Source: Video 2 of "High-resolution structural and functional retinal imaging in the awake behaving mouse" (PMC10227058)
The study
The authors hold adult C57BL/6J-background mice by an implanted headplate over a running wheel, with pupils dilated, image the retina without anaesthesia, and compare awake with ketamine/xylazine-anaesthetised states.

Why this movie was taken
It is part of the basic description of the preparation, using a commercial scanning laser ophthalmoscope (SLO) plus optical coherence tomography (OCT) system (Heidelberg Spectralis) in awake mice, without adaptive optics. Top row, confocal SLO: near-infrared (NIR), blue and fluorescence channels. NIR and blue are reflectance channels for superficial vessels and nerve fibre bundles; fluorescence most likely shows EGFP-labelled microglia of a CX3CR1 mouse (genotype not printed). Middle row: the same channels with the built-in real-time registration, which aligns and can average frames. Bottom: a fundus view with a green box, apparently the OCT scan area, beside an OCT cross-section (B-scan); the cube has about 96 B-scans. SLO runs at up to 8.8 frames per second; no clock is printed. Scale bars: 10° (SLO); 3° and 200 µm (OCT).

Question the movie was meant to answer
How do retinal images from each channel look and move in an awake head-fixed mouse, with and without registration?

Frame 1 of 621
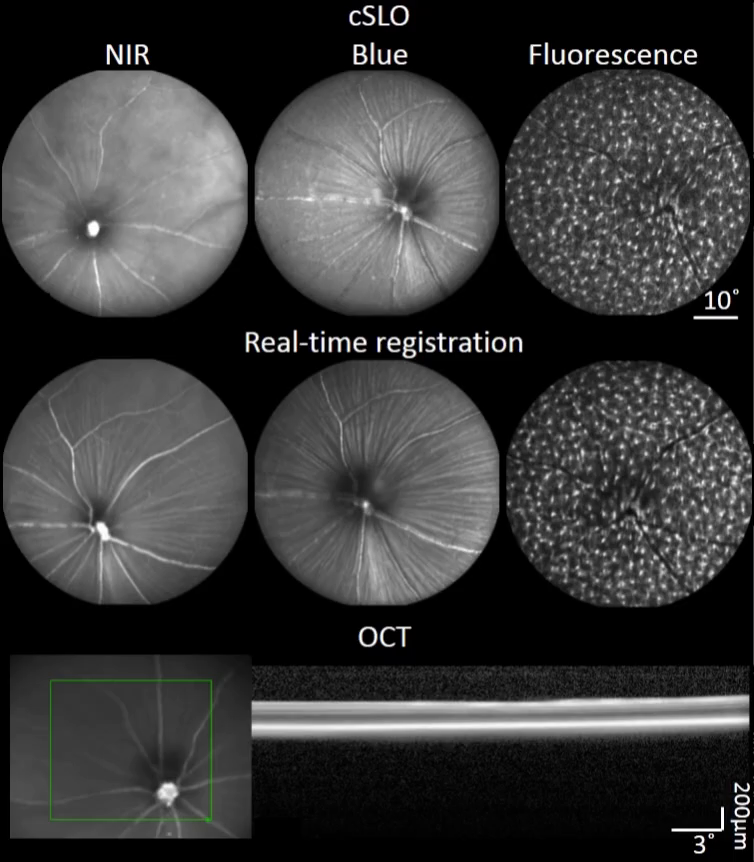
This is the living retina of an awake, head-fixed mouse. Ganglion cell axons run across its inner surface and converge on the optic disc, where they leave for the brain; the reflectance channels show them as fine radial striations, clearest in the blue channel and the registered views. Retinal arteries and veins fan out from the same disc to supply the inner retina, while in mice the choroid supplies the photoreceptors. The fluorescent cells, probably CX3CR1-EGFP microglia, tile the tissue as evenly spaced bright bodies, a pattern expected of resident immune cells holding separate territories. Large vessels cross this mosaic as dark lines, probably because blood absorbs the light.

In depth, OCT shows continuous, smooth layers: a reflective inner retina, darker bands that probably include the photoreceptor nuclei, and a strong outer band near the photoreceptor outer segments and pigment epithelium. The retina looks intact and attached here, with optics clear enough to resolve its layers.

Holding the head leaves the eye muscles, breathing and running active. The experiment asks how far the resulting eye movements displace this tissue, and whether registration compensates. The disc sits differently across panels, but these may be separate recordings, so one frame cannot establish motion.

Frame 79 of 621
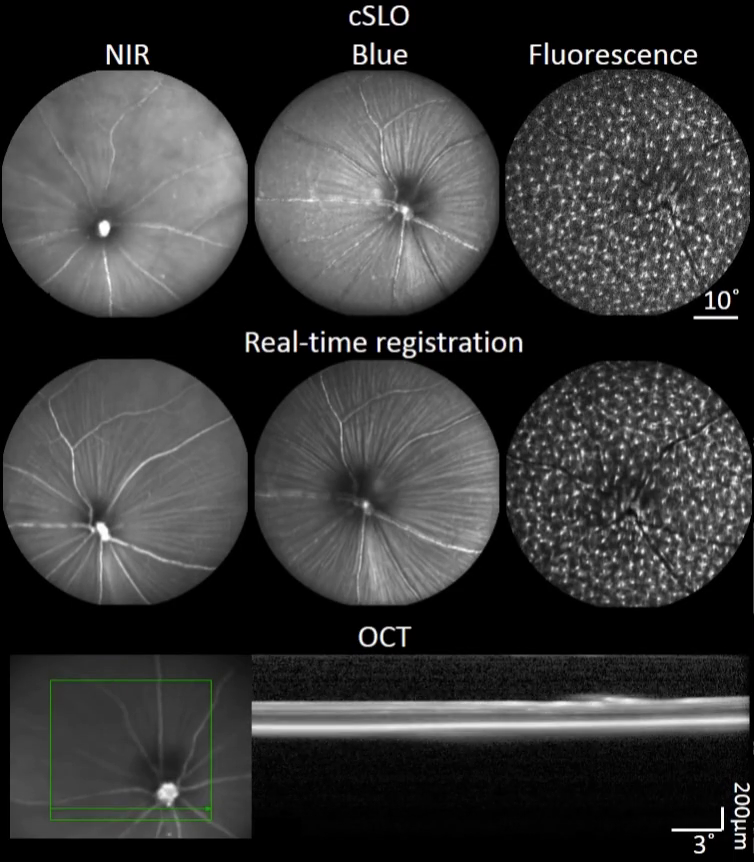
The awake mouse turns its eye slowly. In the unregistered NIR view, the optic disc and the vessels around it shift together by roughly 2.5°, keeping their spacing, which points to rotation of the whole globe rather than deformation of the retina. Playback is frozen on one image for about the first 28 frames, so that stillness says nothing about fixation; once the recording runs, the disc creeps in one direction, a little faster at first. This fits ocular drift, although slow body movement could contribute. The blue and fluorescence views shift by less than 1°, which suits separate recordings. The registered views hold vessels, axon bundles and the presumed microglia in place, but they change only gradually, as a running average would, so they would hide brief movement. The raw fluorescence mosaic also shows no visible rearrangement.

The OCT change is anatomical: the scan line has advanced from the box edge toward the disc. The inner surface now rises into a bright, uneven mound at the disc's lateral position, probably converging axon bundles and large vessels at its margin, while the outer retina stays flat and continuous. The mound is a new location, not swelling over time.

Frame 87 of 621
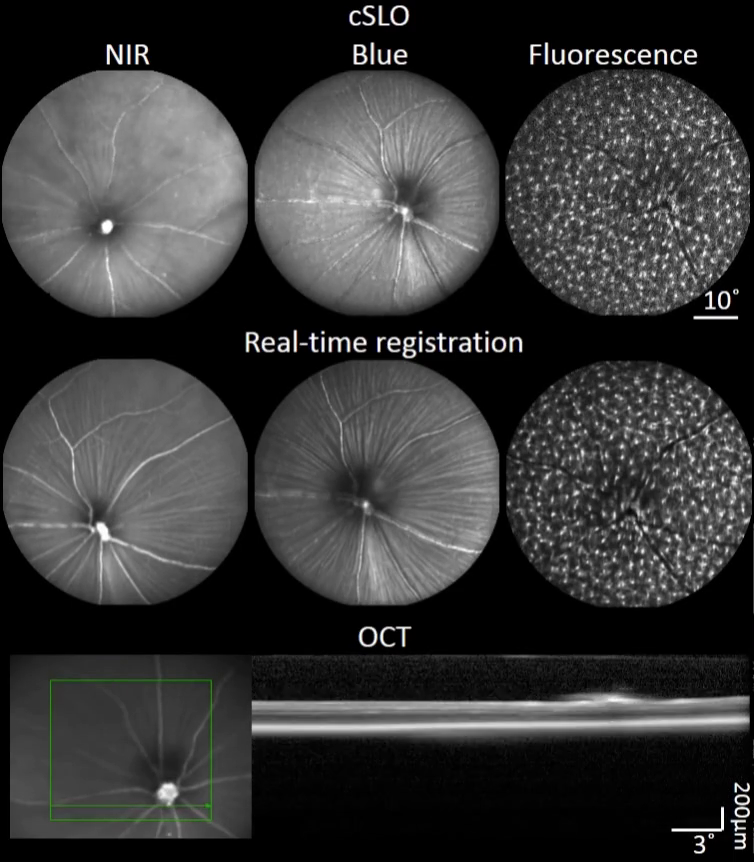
The nerve fibre layer thickens as its axons crowd toward the optic nerve, and the OCT scan is now sampling that convergence. The scan line has moved about 0.5° closer to the disc but still lies roughly 2° short of its centre. The inner-surface mound has become taller and brighter, with a hazy cap reaching slightly into the vitreous. Bundled axons and the large vessels entering over them probably make most of this; glial tissue at the disc could add to the haze. The outer band runs unbroken beneath, so this section has not yet reached the opening where axons pierce the photoreceptor and pigment epithelial layers.

In the unregistered NIR view the disc and vessels move together by only about half a degree, consistent with a small residual eye movement. The registered vessels, axon bundles and presumed microglia keep their arrangement, so nothing here indicates tissue deformation or microglial migration.

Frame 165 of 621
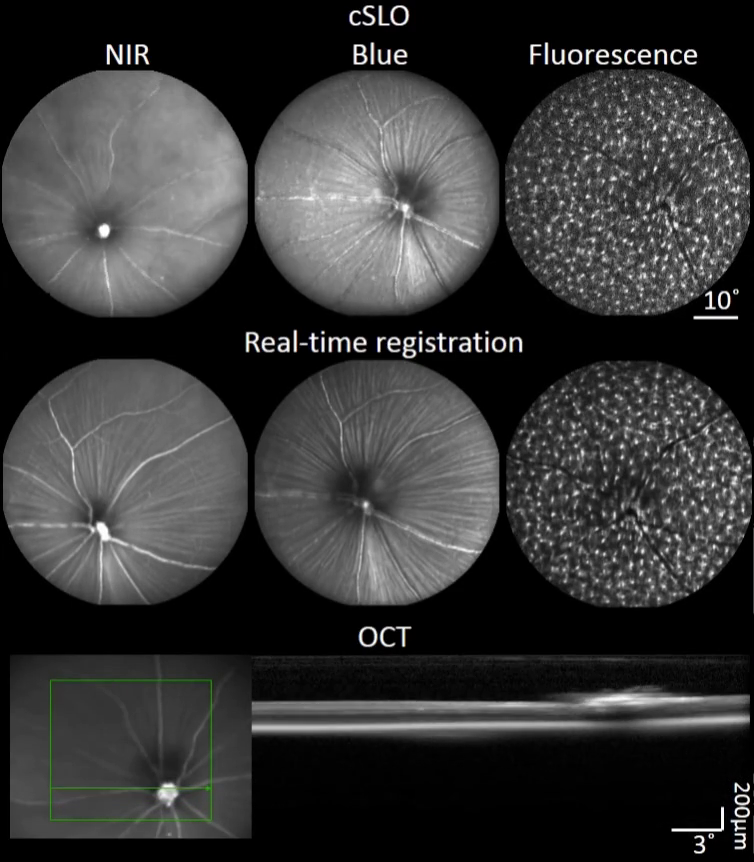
The retina now shows where its axons leave the eye: the OCT scan has advanced about 3°, crossing the optic disc centre to lie just beyond it. Ganglion cell axons pile up and turn into the nerve here, alongside the central vessels, so the inner-surface mound first grows into a bright dome, then gives way to slanting strands on its far side. Those strands are probably vessels or axon bundles cut obliquely, perhaps with glial or hyaloid remnants.

Beneath the mound, the inner layers and outer band dim over roughly 3°, a change that appears partway through the advance and persists. Photoreceptors and pigment epithelium are absent where the nerve passes through, so this fits the edge or width of that opening. Shadowing by overlying blood and axons could also contribute, and the outer band remains faintly traceable.

The unregistered NIR disc and vessels shift together by about 1°, another small eye movement. The registered vessels and presumed microglia hold their pattern.

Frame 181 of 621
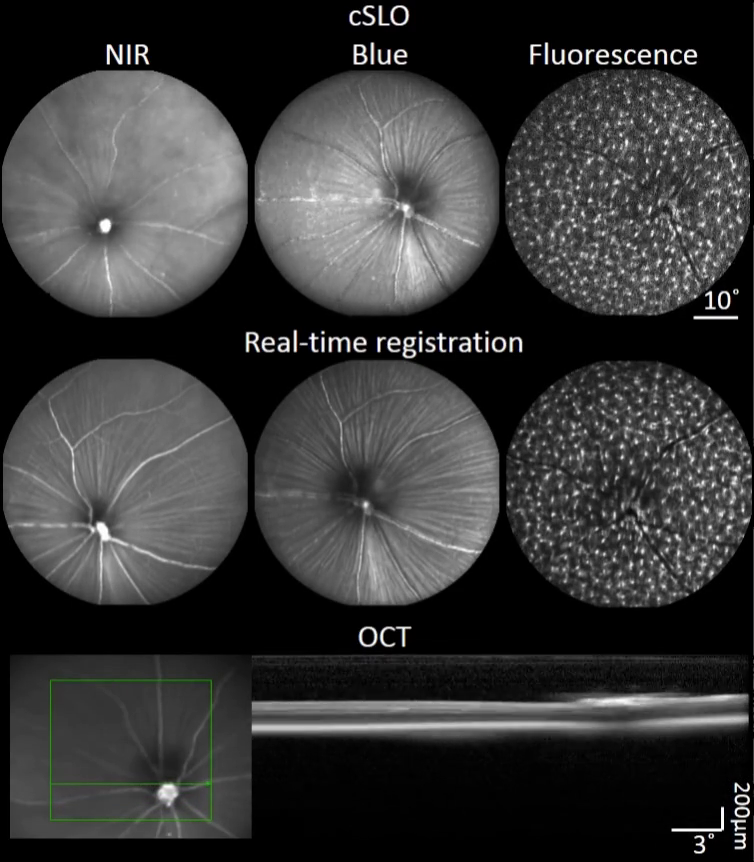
The scan is leaving the optic nerve exit, and ordinary layered retina closes back in beneath it. The section has moved on by about 1°, to nearly 2° past the disc centre. Here fewer ganglion cell axons and vessels are stacked at the inner surface, so the dome flattens to a low bright ridge and the strands reaching into the vitreous shrink to faint haze. Beneath, the outer band regains continuity gradually, keeping only a shallow dim notch. This fits photoreceptors and pigment epithelium resuming at the rim of the nerve opening. Because the overlying mound thins at the same time, relief from shadowing would look similar, so the two remain unseparated. These are changes of position, not remodelling.

The awake eye makes another small movement: the unregistered NIR disc and vessels shift together by about 1°, mostly at the start, then hold nearly steady, suggesting a brief rotation followed by fixation. Registered vessels, axon bundles and presumed microglia show no rearrangement.

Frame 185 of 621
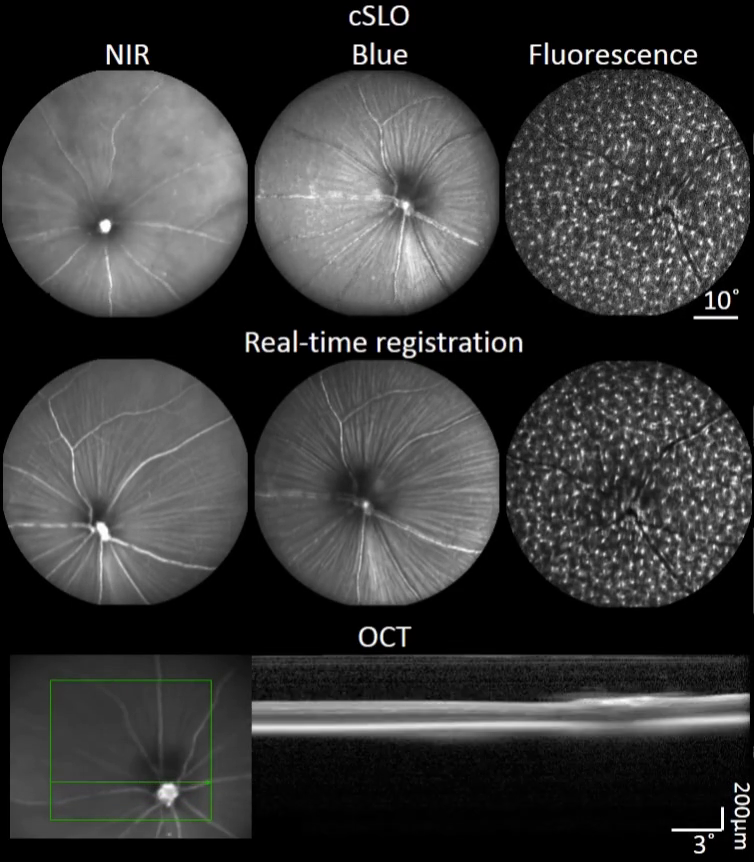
The retina returns a little further toward its usual layering as the OCT scan takes a single B-scan step, roughly 0.3°, to just under 2° past the disc centre. Fewer converging axons and vessels probably lie in this plane, so the inner-surface ridge becomes lower and less bright and the haze above it thins. The whole section also brightens, including outer retina far from the disc, so part of the outer band's gain is a general change in signal and not local recovery. The notch still improves relative to its surroundings, from a little over half of the neighbouring brightness to about three fifths. That fits either intact photoreceptors and pigment epithelium at the rim of the nerve opening or a lighter shadow from the thinner tissue above. Ridge and notch fade together, so this step does not separate the two.

The eye is nearly still: the disc and vessels hold their place even in the unregistered NIR view, suggesting a brief stretch of stable gaze. The presumed microglia show no rearrangement, as expected over so few frames.

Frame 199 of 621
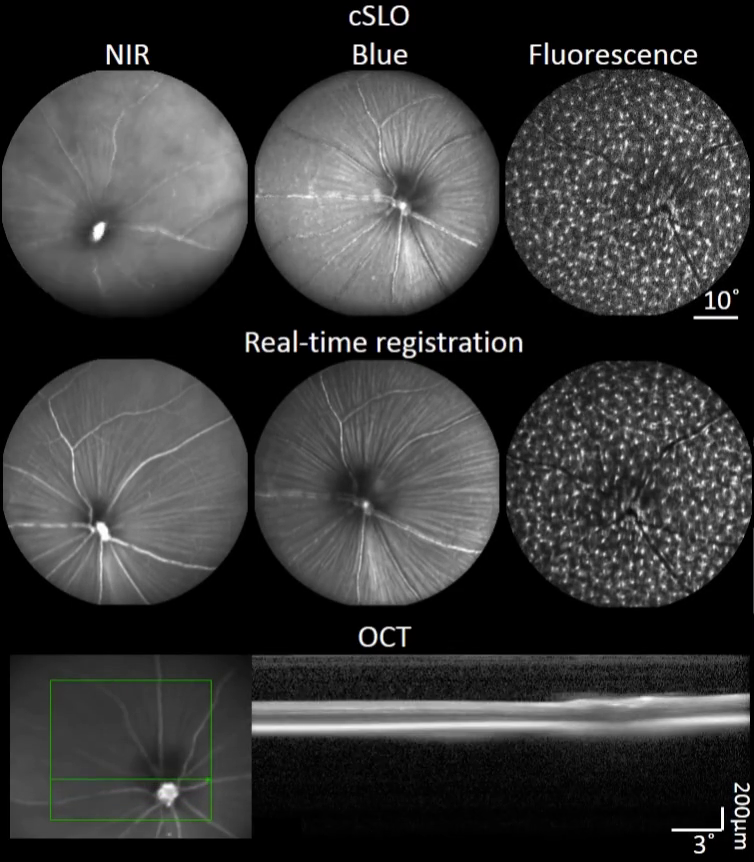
The awake animal interrupts its steady gaze with a fast eye event, quick enough to catch the retina mid-movement. The unregistered NIR disc and vessels stay within a fraction of a degree at first, then the disc abruptly shifts by about 2° and stretches obliquely. Vessels above it barely move, while the retina below turns dark and blurred. The scanner builds each image line by line, so this partial distortion suggests that the globe moved during one sweep, within roughly a tenth of a second, rather than that the tissue deformed. Loss of light on one side points to a blink, perhaps with globe retraction, or a rotation that let the iris or lid clip the beam; one such image cannot separate these.

The OCT section is another 0.5–0.7° beyond the disc. Its inner ridge breaks into low bumps, probably separating axon bundles and vessels. The outer band can be followed throughout but still dips to about two thirds of its neighbouring brightness. The registered microglia and vessels keep their pattern.

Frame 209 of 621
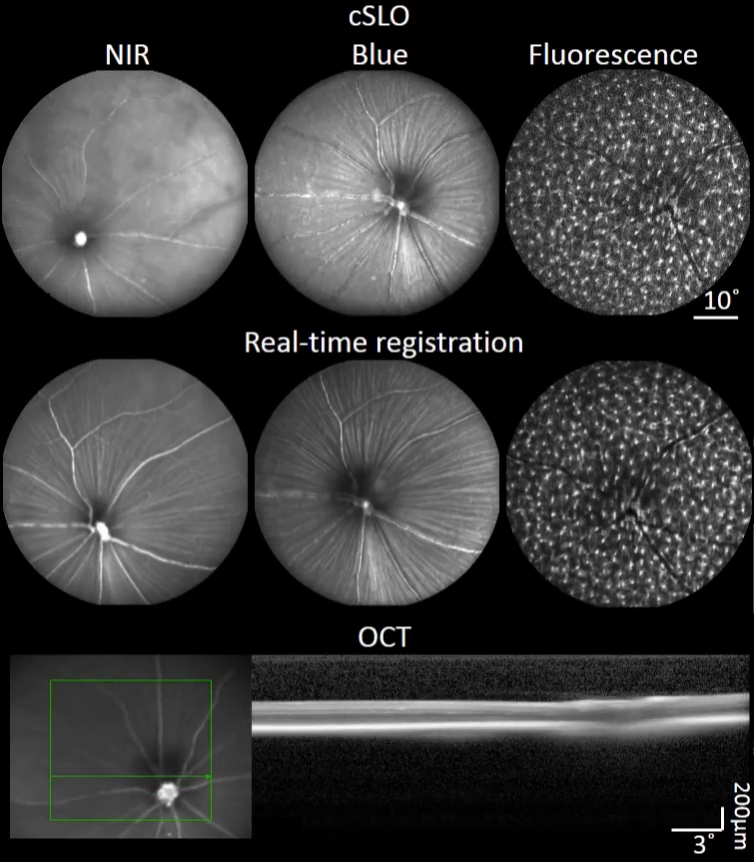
The eye closes briefly and reopens at a new gaze. In the unregistered NIR view, darkness first covers only the retina below the disc. The next sweep is then almost wholly dark apart from a faint featureless band, and the one after is dark only above the disc before full light returns. With sweeps running from top to bottom, one occlusion that began late in the first sweep, spanned the second and ended early in the third would produce this sequence, so light was blocked for roughly 0.15–0.2 s. Near-total loss of light favours lid closure over clipping by the iris; globe retraction may accompany it but cannot be seen. The disc ends the occlusion 5–6° from its position in the distorted sweep, displaced obliquely, then returns by nearly 2°, and the vessels travel with it. Its restored round outline supports the earlier reading of scan distortion.

The OCT section lies about 0.5° farther past the disc, where ganglion cell axons and vessels form lower bumps; the outer band keeps its dip and is slightly weaker there. Registered vessels and presumed microglia remain unchanged, but these views may not record the same eye movement.

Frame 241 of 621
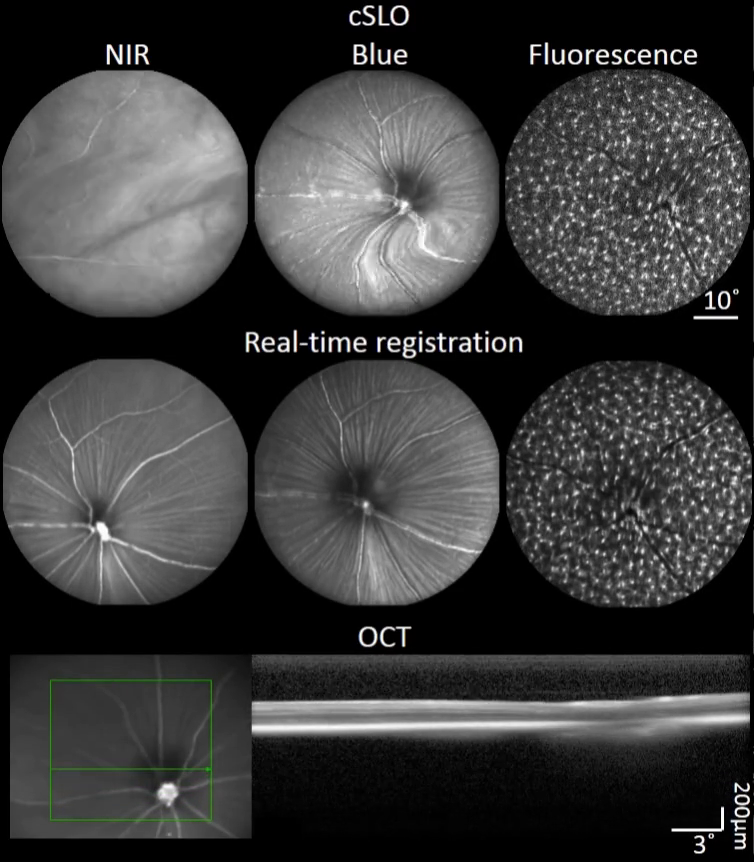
The awake mouse holds its gaze for most of this interval, with about 1° of drift, then makes what is probably a saccade large enough to carry the optic nerve head out of view. In the unregistered NIR channel, the uppermost vessel stays in place while the retina below is sheared into oblique streaks and the disc disappears; a lower vessel is displaced by about 20°. Because the upper retina was sampled before the globe turned, this supports the earlier top-to-bottom sweep reading. Illumination persists, so a blink is unnecessary here. In other work, head-restrained mice make saccades averaging about 12° that accompany attempted head turns [PMC7284311].

The blue view shows a smaller event: axon bundles and vessels below the disc shift by about 9° while those above stay straight, so the eye turned mid-sweep, perhaps easing back slightly at the end. The registered vessels and presumed microglia keep their pattern.

The OCT section is now about 4.5° past the disc centre. The inner ridge has nearly flattened, yet the outer band has weakened again, to about half its neighbouring brightness. This second weak stretch, after partial recovery, weakens my earlier link between ridge and notch; local tissue tilt or altered reflectivity is possible.

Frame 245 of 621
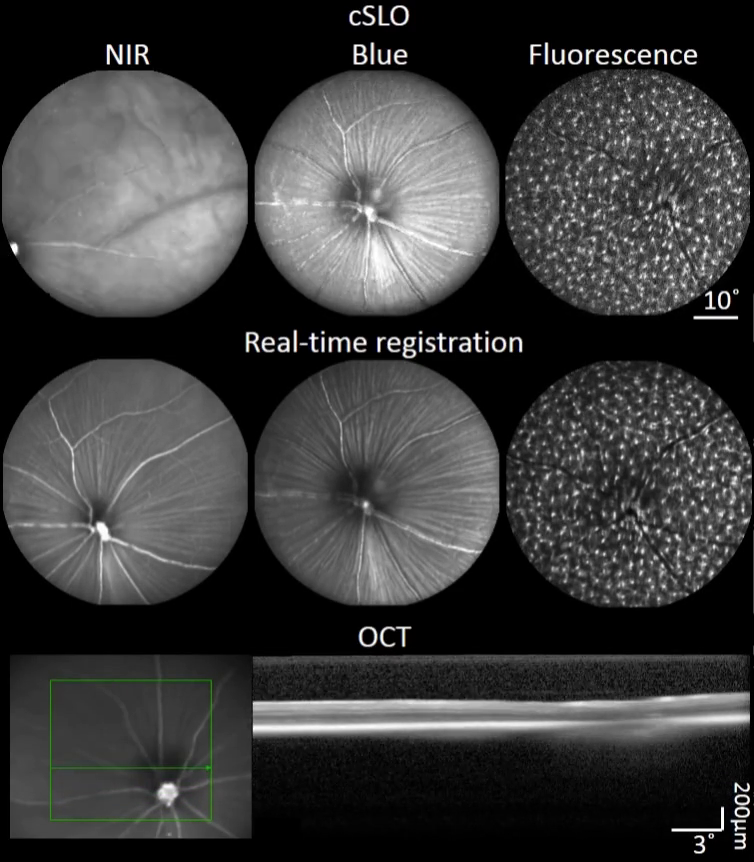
The eye overshoots in its probable saccade and slips partly back before its new gaze is sampled. In the unregistered NIR view, the optic disc reappears at the extreme edge of the field, about 25° from its centre, with a vessel running straight from it. This vessel lay 3–4° farther out late in the distorted sweep, so the globe had already gone past its later position within that sweep and then returned. A pulse of muscle force slightly too large for the new holding tension would do this, as would elastic recoil of the orbital tissues. The net turn is about 17°. Mottling and a broad dark band now dominate this eccentric view. They are probably choroidal structure and a large deep vessel seen by NIR through the pigment epithelium, although altered focus or oblique illumination could contribute.

In the blue channel, the disc and upper vessels move by about 8° while the lower vessels come back by about 2°, and axon bundles run straight again. That eye, too, stepped mid-sweep and partly returned.

OCT advances about one B-scan, with its dim outer band persisting. The registered vessels and presumed microglia keep their pattern.

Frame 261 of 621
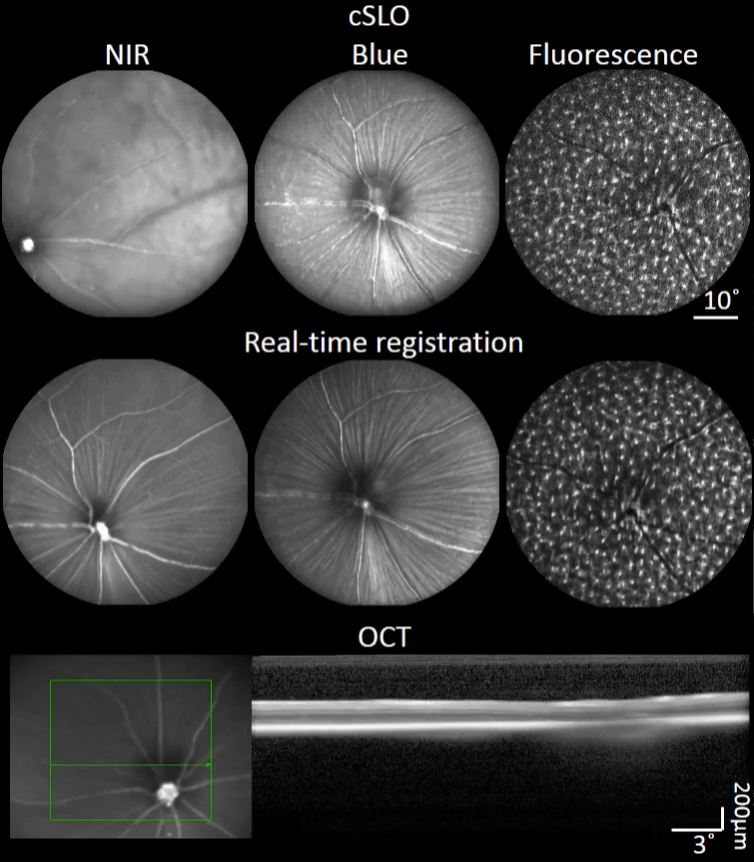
The eye drifts slowly back from its eccentric gaze after the rapid step. In the unregistered NIR view, the optic disc moves steadily inward from the field edge by about 3°, bringing more of its vessels and axon-lined retina into view. The mottling and broad dark band travel with it, so they belong to the back of the eye; this favours a choroidal vessel over uneven illumination. In other work, an imperfect gaze-holding signal lets eccentric eyes drift toward centre, a plausible cause here.

The blue view moves about 2.5°, mostly early, then slows, as if settling after its own step. Registered vessels, axon bundles and presumed microglia keep their pattern.

OCT moves about 0.5°, to roughly 5° beyond the disc, where the outer band is more continuous. Hazy signal still lies beneath its weakened stretch; simple shadowing should darken deeper tissue too, so locally altered reflectivity or light transmission is more likely, though cause remains uncertain.

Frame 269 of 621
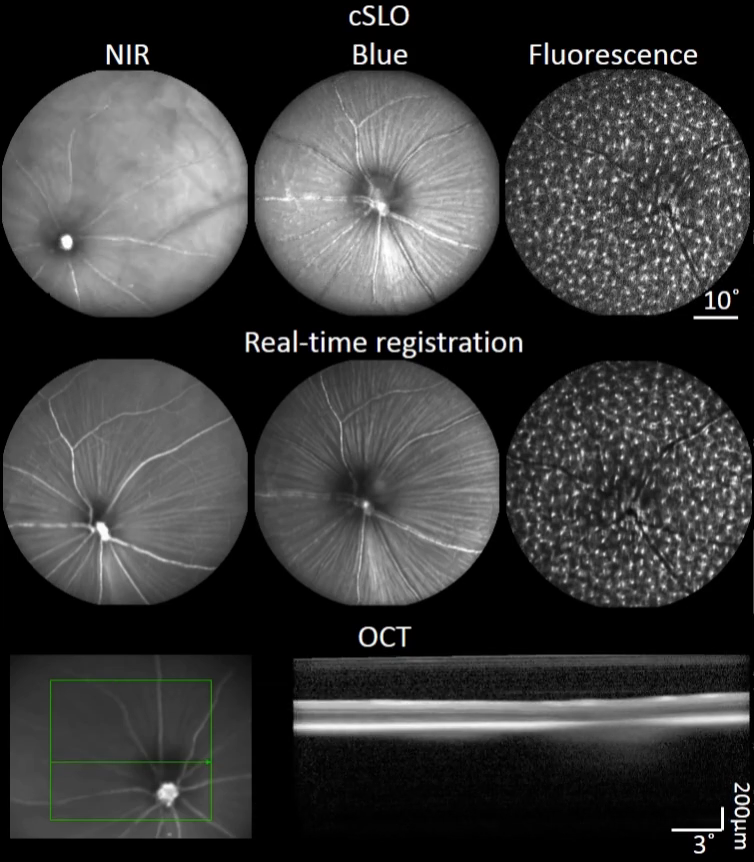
The awake mouse ends its slow drift with a rapid turn that brings gaze back toward where it was before the large excursion. In the unregistered NIR view, the optic disc creeps inward by about 0.5°, then jumps roughly 8° between consecutive sweeps, a pace that fits a saccade driven by the eye muscles rather than passive drift. Retinal vessels and the broad dark band shift with the disc, so the whole globe rotates and the tissue keeps its shape. The blue view moves by about 1° or less, and the registered vessels and presumed microglia keep their pattern.

The OCT recording probably catches another eye movement: one end of the section is suddenly missing over about 3.5°, shrinking to 2.5°, while the visible layers stay aligned. The gap opens before the NIR jump, in keeping with separate recordings. Registration has probably shifted the section, so no retina has been lost. The weakened outer band keeps its place among the layers despite this shift, which favours a tissue-linked cause over a dim spot fixed in the scan. The section is now about 5.5–6° beyond the disc.

